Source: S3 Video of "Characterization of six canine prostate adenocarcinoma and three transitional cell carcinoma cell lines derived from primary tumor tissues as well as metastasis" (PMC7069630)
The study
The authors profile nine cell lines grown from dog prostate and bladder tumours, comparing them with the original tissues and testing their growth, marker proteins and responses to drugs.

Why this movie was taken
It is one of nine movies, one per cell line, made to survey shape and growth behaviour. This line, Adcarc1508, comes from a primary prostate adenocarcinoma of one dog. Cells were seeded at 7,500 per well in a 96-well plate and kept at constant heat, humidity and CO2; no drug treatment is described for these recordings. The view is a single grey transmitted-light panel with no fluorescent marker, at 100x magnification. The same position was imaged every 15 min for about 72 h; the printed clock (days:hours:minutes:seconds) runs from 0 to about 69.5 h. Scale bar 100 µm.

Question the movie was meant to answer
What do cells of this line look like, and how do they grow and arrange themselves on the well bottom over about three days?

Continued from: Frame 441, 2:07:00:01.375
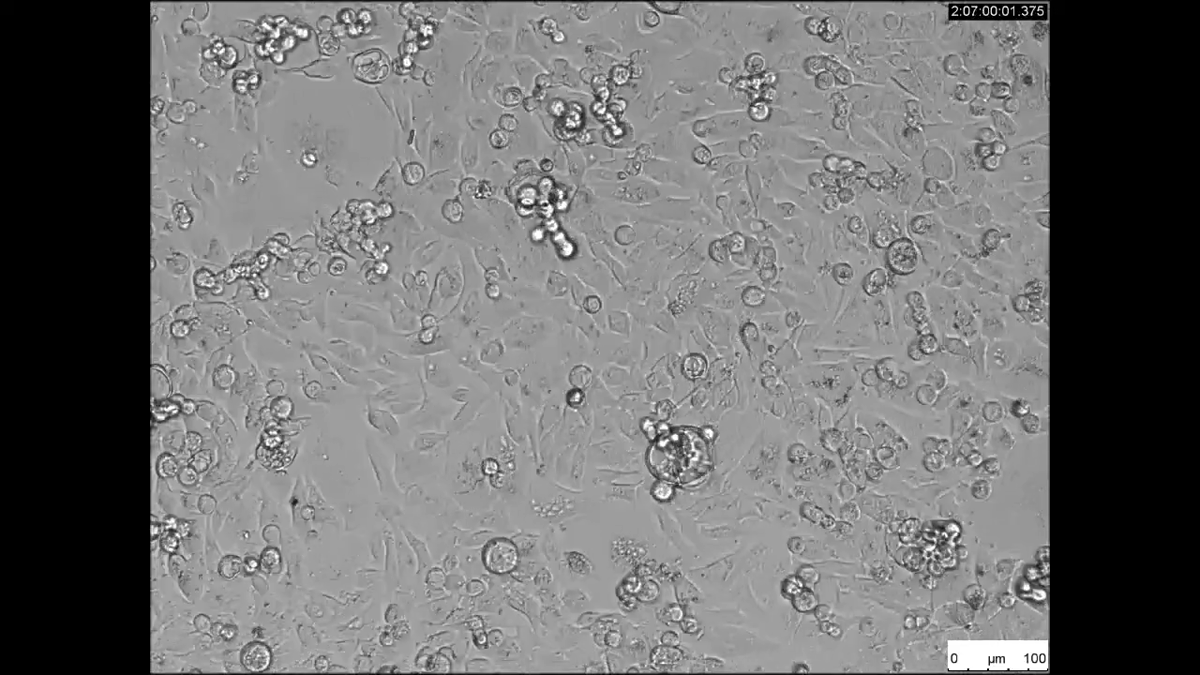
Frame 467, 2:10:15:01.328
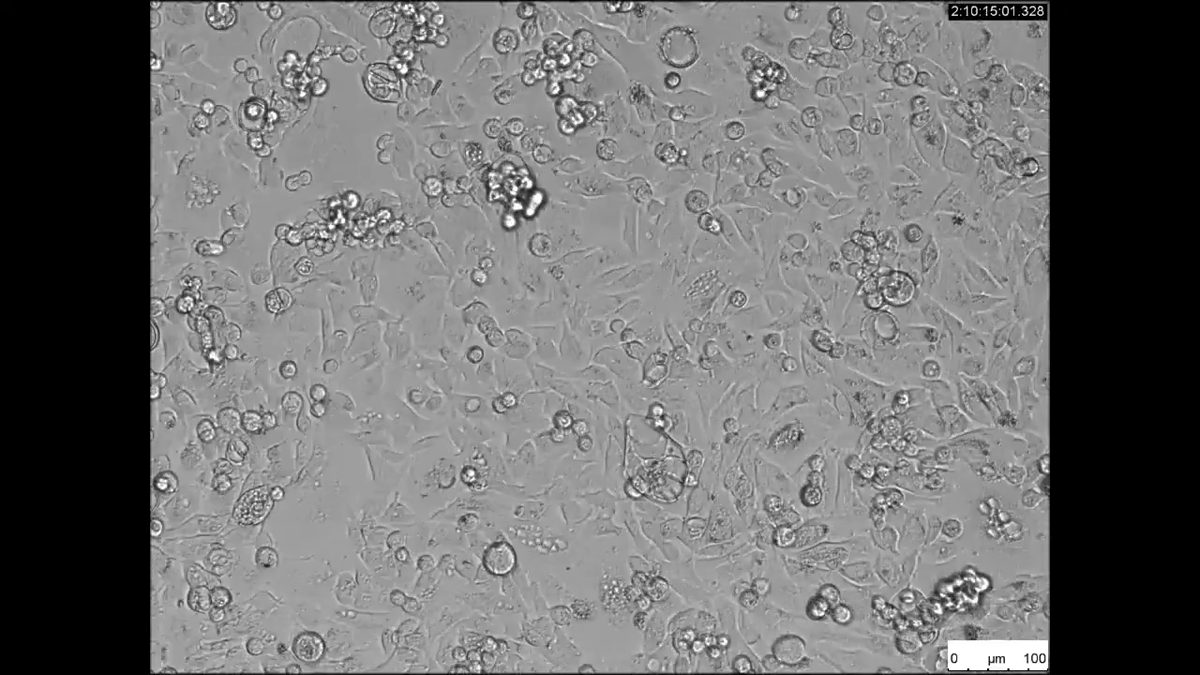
Vacuolated cells are re-gripping the plastic and becoming more numerous. The large multi-chambered body kept its bright cells but moved them: spheres that had seemed to lie inside gathered as a clump at its apex by about 56:30, with others still stuck on both flanks, which favours surface attachment over engulfment. Between about 57:00 and 58:15 the body went from rounded to a tall, straight-sided shape, with one broad clear compartment above smaller chambers. Renewed adhesion with contractile tension between anchor points would explain this, although partial collapse of the vacuoles remains possible. Elsewhere, thin-rimmed ringed cells have appeared near the top and at right. Near the right edge, a faint, flat vesicular patch gathered into a grape-like cluster, either a vacuolating cell drawing in its edges or one blebbing as it degenerates.

The large sphere at lower left of centre has stayed round for almost four hours without dividing, so normal mitosis is now unlikely; arrest, detachment or vacuolation fits better.

The upper-middle clump drew its dangling string into a compact mass, showing that trailing cells need not be shed. The upper-left gap persists.

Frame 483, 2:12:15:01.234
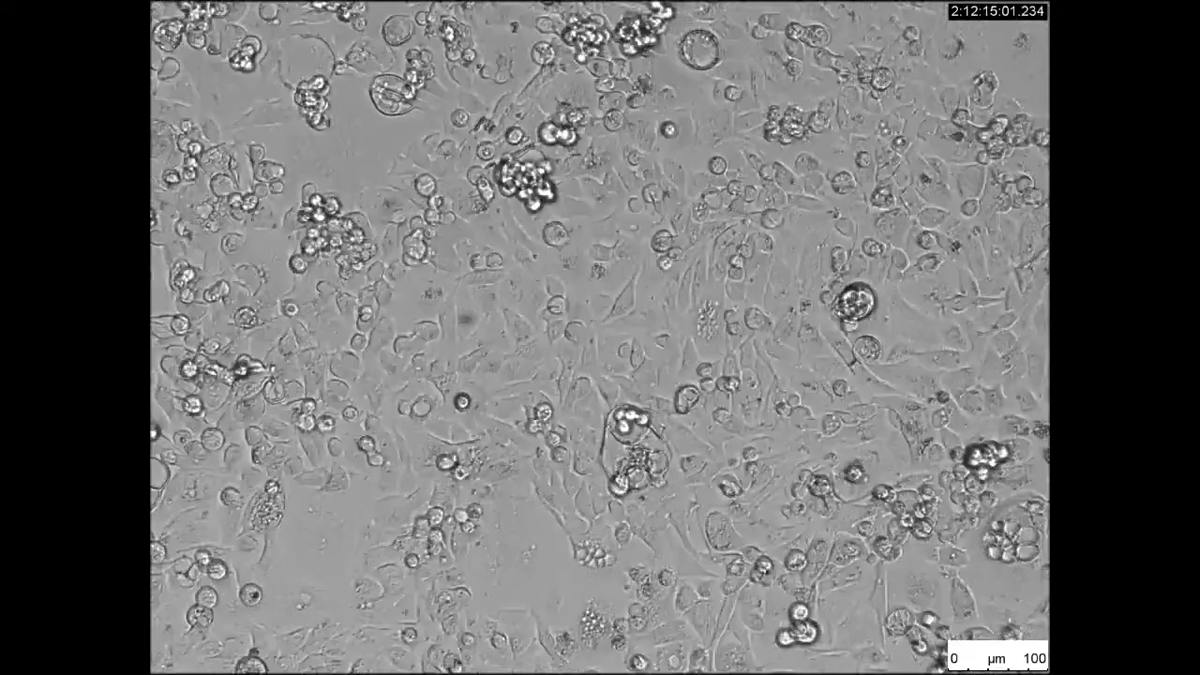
Vacuolation is still advancing. The grape-like cluster near the right edge opened into a rosette of clear chambers around a granular centre, growing from roughly 45 to 55–60 µm across. Steady enlargement without shed fragments favours swelling vacuoles over apoptotic blebbing, though large blebs remain possible. Another vesicle-filled patch, right of lower centre, shifted about 50 µm and now joins a fan-shaped flat cell, so vesicle-laden cells can evidently still spread.

The tall multi-chambered body kept straight, taut margins, but bright spheres from its apex now overlie or occupy its upper compartment, and its middle has become granular; engulfment and overlap look alike here.

The large undivided sphere, intact at 58:15, paled to a thin empty ring by 58:30; at 58:45 only a flat, faintly granular patch lay there, with no daughters. Residue left in place makes rupture likelier than detachment or division, repeating the fate of the ballooned body five hours earlier.

Rounded cells at right gathered into a compact clump by about 59:45, while others stayed loosely linked below. The clearing left of lower centre has widened, so the flat layer can reopen as well as close.

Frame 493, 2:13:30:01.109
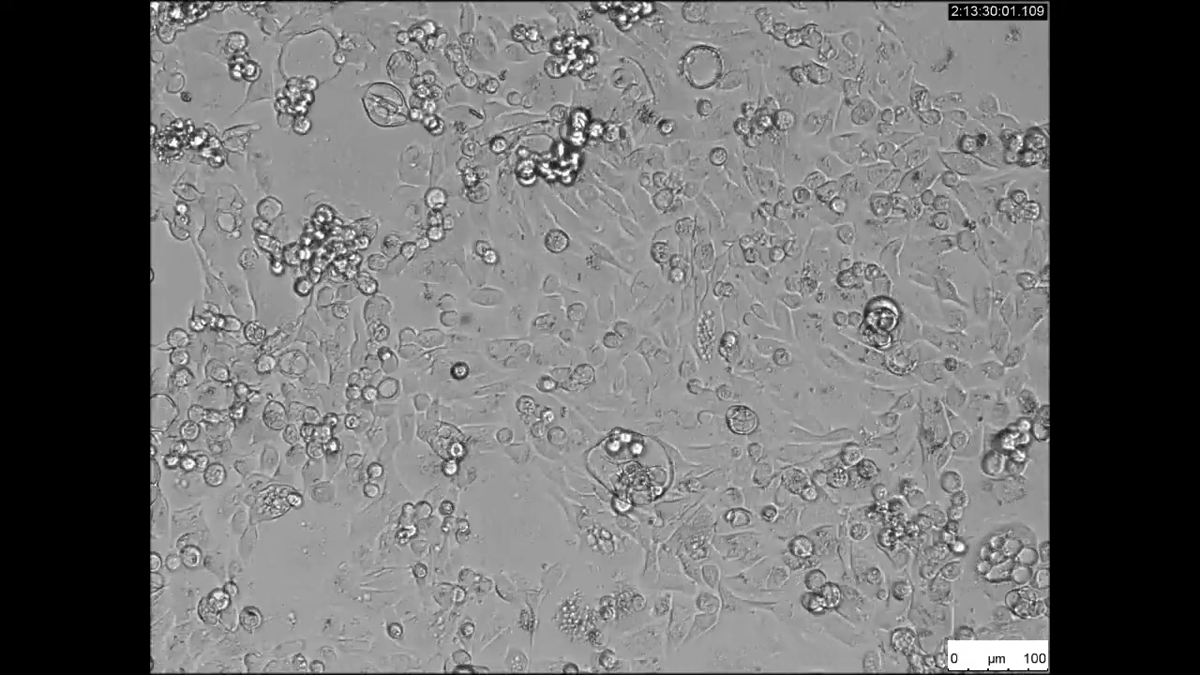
The vacuolated cells are switching between stretched and rounded states while their compartments keep changing. The large multi-chambered body lost its straight flanks and broadened steadily, from a tall shape about 70 µm wide to a rounder one about 90 µm across. Release of anchor points would relax its margin, though flattening or fluid uptake may contribute. The bright spheres moved with its upper compartment until one began to separate near 61:15, so they may be stuck to the surface rather than internalised. The rosette near the right edge now has larger, cleaner domes, supporting swelling vacuoles.

At mid-right, a sphere packed with bright contents developed a clear crescent by 60:45, and by 61:30 its contents lay to one side against a rounded inner body. This resembles vacuole growth or a cell-in-cell, but overlap could mimic both.

Rounded cells keep aggregating: two upper-middle groups joined into one angular mass, and the left clump compacted while linked to a string of neighbours. Open plastic persists below.

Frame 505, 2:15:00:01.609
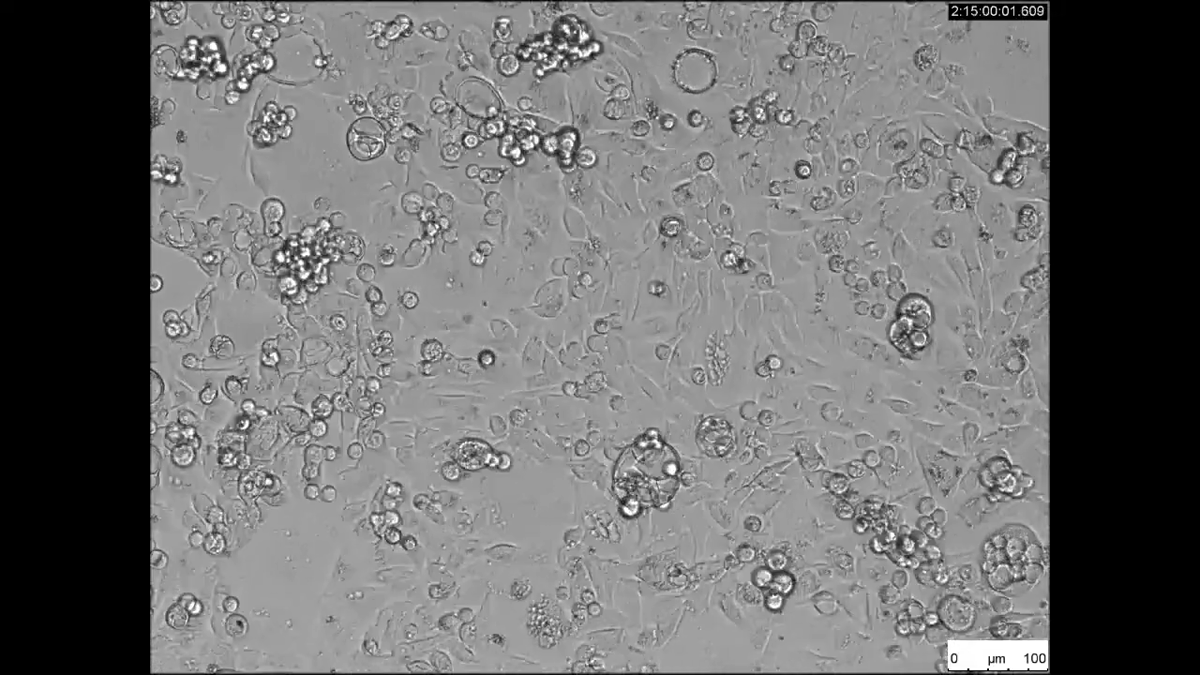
Vacuolated cells are rounding up across the field, which points to rising cortical tension and loosening grip. The large multi-chambered body drew in from about 90 to 70 µm wide and became a taut sphere by 62:15–63:00. One of the bright cells that had seemed to lie in its upper compartment slid to the flank and the others collected at the apex, so they probably sit on its surface. A lemon-shaped chambered cell near the upper-left gap also became round. Contraction toward a sphere can narrow a flattened cell without fluid loss.

The rosette near the right edge now shows its chambers inside one smooth outer envelope, which favours internal vacuoles over surface blebs. A sphere in the right half swelled modestly, from roughly 34 to 40 µm, cleared on one side, looked briefly misshapen at 62:45, then became round and multi-chambered, so its compartments rearrange within minutes.

The mid-right body elongated into several rounded compartments. The ringed cell beneath it crumpled at 62:45 and was no longer distinct by 63:00; rupture, flattening or uptake could explain this.

Two clumps at the top fused by about 62:00, while the one below loosened into a chain, so aggregation remains reversible.

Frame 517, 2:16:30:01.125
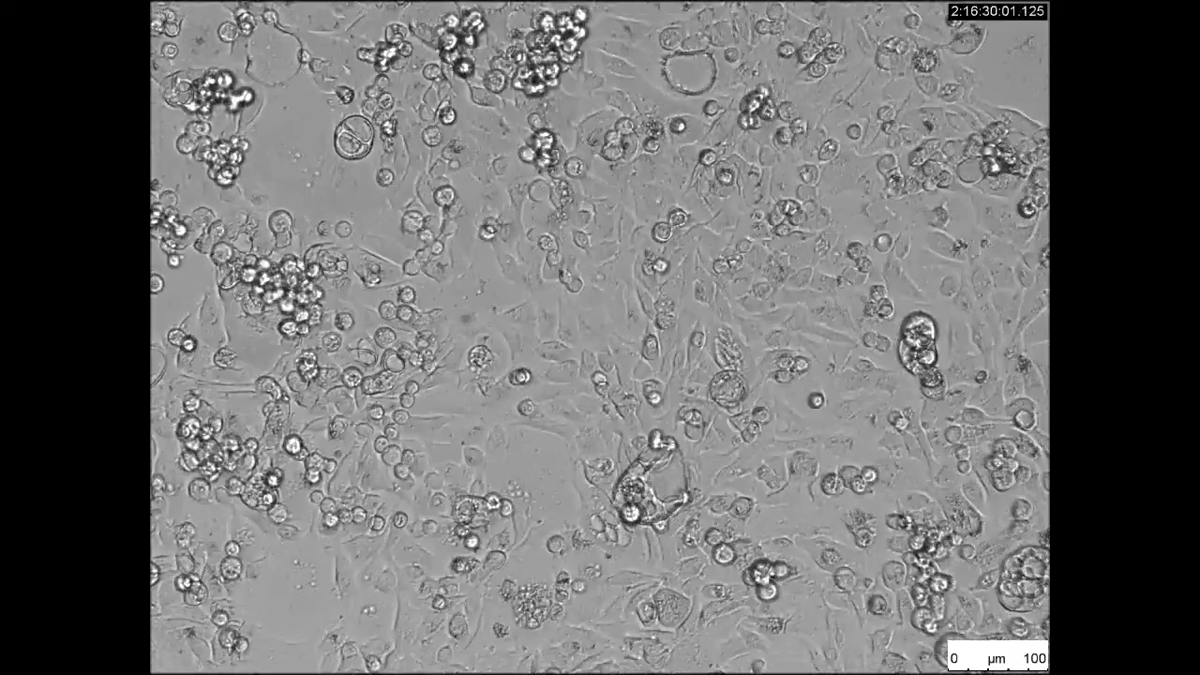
The vacuolated cells are re-anchoring after their rounding, so neither shape is an endpoint. The large multi-chambered body lost its taut sphere by about 63:30 and became angular, with straight edges between corners and its granular contents gathered beside a large clear compartment. Renewed traction probably stretched it, though partial collapse would look similar.

The round chambered cell beside the upper-left gap kept its size while its septa became fewer and simpler, suggesting that neighbouring vacuoles merged rather than took up fluid. The mid-right body drew its compartments into a row within one smooth envelope, favouring internal vacuoles or engulfed cells over a loose cluster. The ringed cell near the top stayed closed, but its upper rim flattened by 64:15 beneath round and spread neighbours that touched it; contact pressure or re-adhesion would explain this.

The upper-middle aggregate split by 63:15. One part moved roughly 100 µm toward the top clump while the other stayed, probably towed by underlying cells or carried by fluid. Open plastic persists on the left and beside the large body, so there is still no sheet.

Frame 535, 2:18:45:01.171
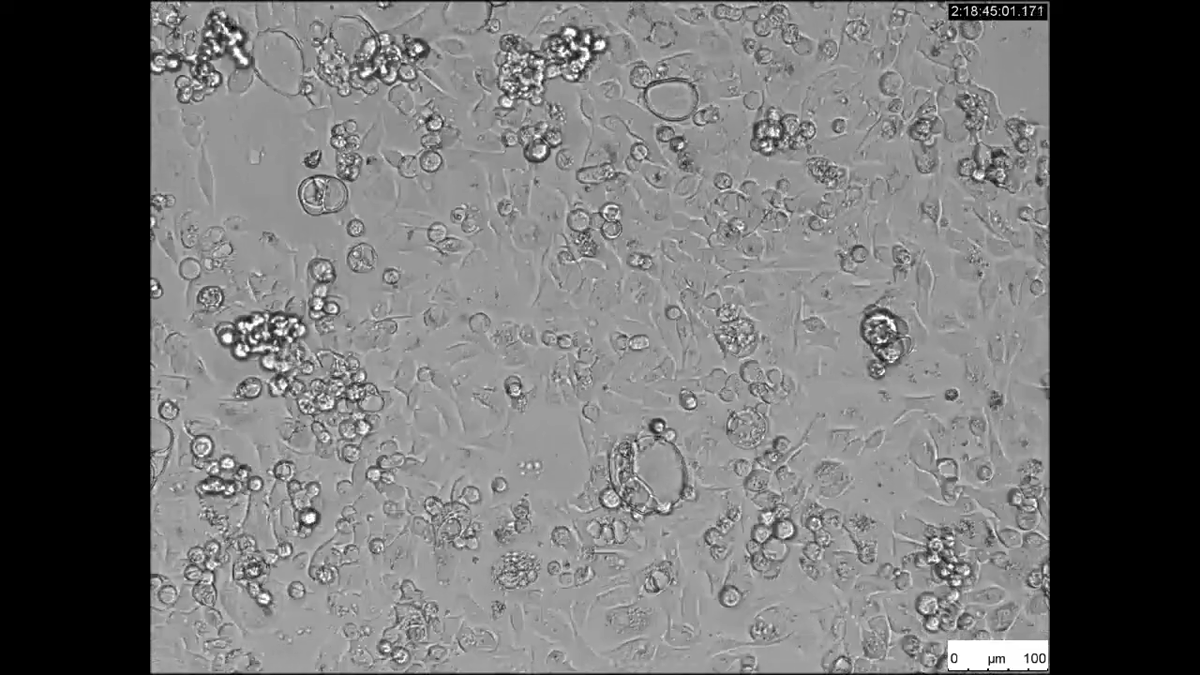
The stretched vacuolated cells are recovering smooth outlines, so their thin walls are holding. The large multi-chambered body lost its sharp corners by about 65:15 and now bows around an intact clear oval compartment, with granular contents and smaller chambers to one side. That argues against the partial collapse I allowed; changing traction on a pressurised vacuole fits better. Likewise, the ringed cell near the top stayed closed while it flattened into a dome about 58 µm wide and 40 µm tall by 65:30–66:00, then regained a smoother oval. It widened as its height fell, so it was deformed rather than emptied. A large, very thin-rimmed oval persists beside the upper-left gap with a fainter one near it, probably further vacuolated cells.

The mid-right body drew its row of compartments into a shorter, rounder form. The chambered cell by the gap moved about 65 µm while one clear chamber swelled beside its septate part; neighbours may be carrying it.

Aggregates are still exchanging cells: one top clump joined its smaller neighbour, the left clump condensed beside a looser group, and the lower-left clump strung out and scattered.

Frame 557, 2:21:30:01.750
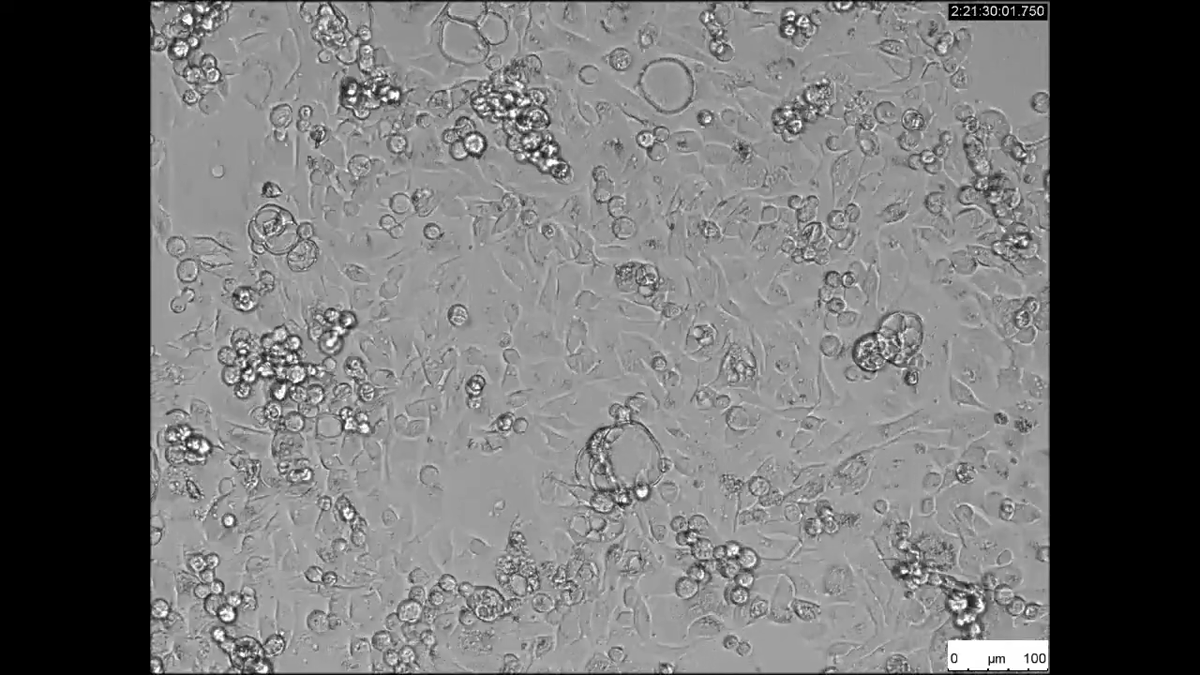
The vacuolated cells are still swelling and reshaping as recording ends, with varied outcomes. The mid-right body kept its dense granular sphere but pushed out a clear dome from about 67:15, which became a septate lobe by 69:30. Vacuole expansion probably drives this, though rotation of a hidden part could contribute. Its two distinct lobes weaken my single-envelope reading; two adherent cells or a cell-in-cell are plausible. The large multi-chambered body and ringed cell near the top rounded again around intact clear spaces.

Left of the mid-right body, a vesicle-filled sphere stretched into a lens by 67:45–68:00, then an angular flat cell, evidently re-gripping. Below it, the chambered sphere that had swelled around 63 h collapsed between 67:30 and 68:00 into a smaller ragged cluster that persisted, suggesting rupture or degeneration. The thin-rimmed oval beside the upper-left gap also lost its closed outline by about 67:15, leaving only a faint irregular contour.

The left clump loosened while the top aggregate drew into a diagonal string. After three days this line remains a gapped layer of spindles and polygons beneath reversible clumps: it adheres and expands, but shows little sheet-forming cohesion.

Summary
These canine prostate carcinoma cells grip the plastic, crawl individually and divide, while adhering to one another only weakly and reversibly. At the start they were sparse spindles, wedges and polygons; within 30 minutes a small chain had opened up, and by 45 minutes one sphere had become two touching daughters. By 18 h the population was much denser but uneven, through division and probably migration. Dark, blebbed or fragmenting cells by 8–9.5 h and around 34 h suggest that death accompanied growth.

From about 42 h, rounded cells became common above the flat layer and already formed clumps, which later split, fused and shed cells. Some cell–cell adhesion therefore persists, probably outweighed by traction and cortical tension. Vacuolated cells were present from the start and became more numerous. One very broad flat cell developed chambers between roughly 34 and 44.5 h, then alternated between stretched and rounded shapes around intact clear spaces until 69.5 h. Others did not last: a ballooned body burst at 53:30–53:45.

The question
The movie answers the question clearly for shape and arrangement, but only partly for growth. Adcarc1508 cells are mainly spindles and polygons of very variable size, with rounded cells and a vacuolated minority. They start scattered (0 h), crowd unevenly while remaining separate (18:15), then form a gapped flat layer beneath loose, reversible clumps (52:15, 61:30). Cell-covered area, judged by texture, rose from about 14% to 46% at 18 h and 80% by 42 h, then nearly levelled off, while the bright signal of rounded cells rose roughly fourfold between 36 and 66 h. At 69:30 open plastic still remains, especially on the left, and there is no continuous epithelial sheet. A doubling time cannot be given: cells enter and leave the field, overlap and die, and rounded cells are not all mitotic. One position also cannot represent the whole well.

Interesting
Giant vacuoles form in living cells, and some end in rupture. One flat cell became multi-chambered and repeatedly regained smooth outlines, but the balloon at 53:45, a large sphere at 58:30 and a chambered sphere by 68:00 collapsed within one or two frames. Stalled macropinosomes, ending in methuosis as in other cancer cells (PMC4329815), blocked vesicle traffic or fluid secretion could be responsible. I am confident of the vacuolation and of the first burst, not their cause. Dextran uptake, LAMP1 and membrane labelling, a membrane-integrity dye, and PIKfyve or macropinocytosis perturbation would help separate these.

Some chambered bodies may contain engulfed neighbours. Bright cells stayed with the large body for hours but moved between apparent interior and rim (56:30, 63:00), which favours surface attachment there; the mid-right body ended as a granular sphere joined to a septate lobe (69:30). Entosis is possible, but my confidence is low. Mixed two-colour cultures and confocal imaging, with ROCK inhibition, would test it.

Division may sometimes fail. One sphere cleaved at 16:00 but was a single full-size sphere again by 17:15, and other large spheres stayed round for hours. Regressed cytokinesis, mitotic arrest, polyploidy or lost adhesion could explain this; I am confident of the cleavage and re-merging in outline and of the prolonged rounding. H2B and tubulin reporters, phospho-histone H3 and DNA-content measurements would distinguish them.

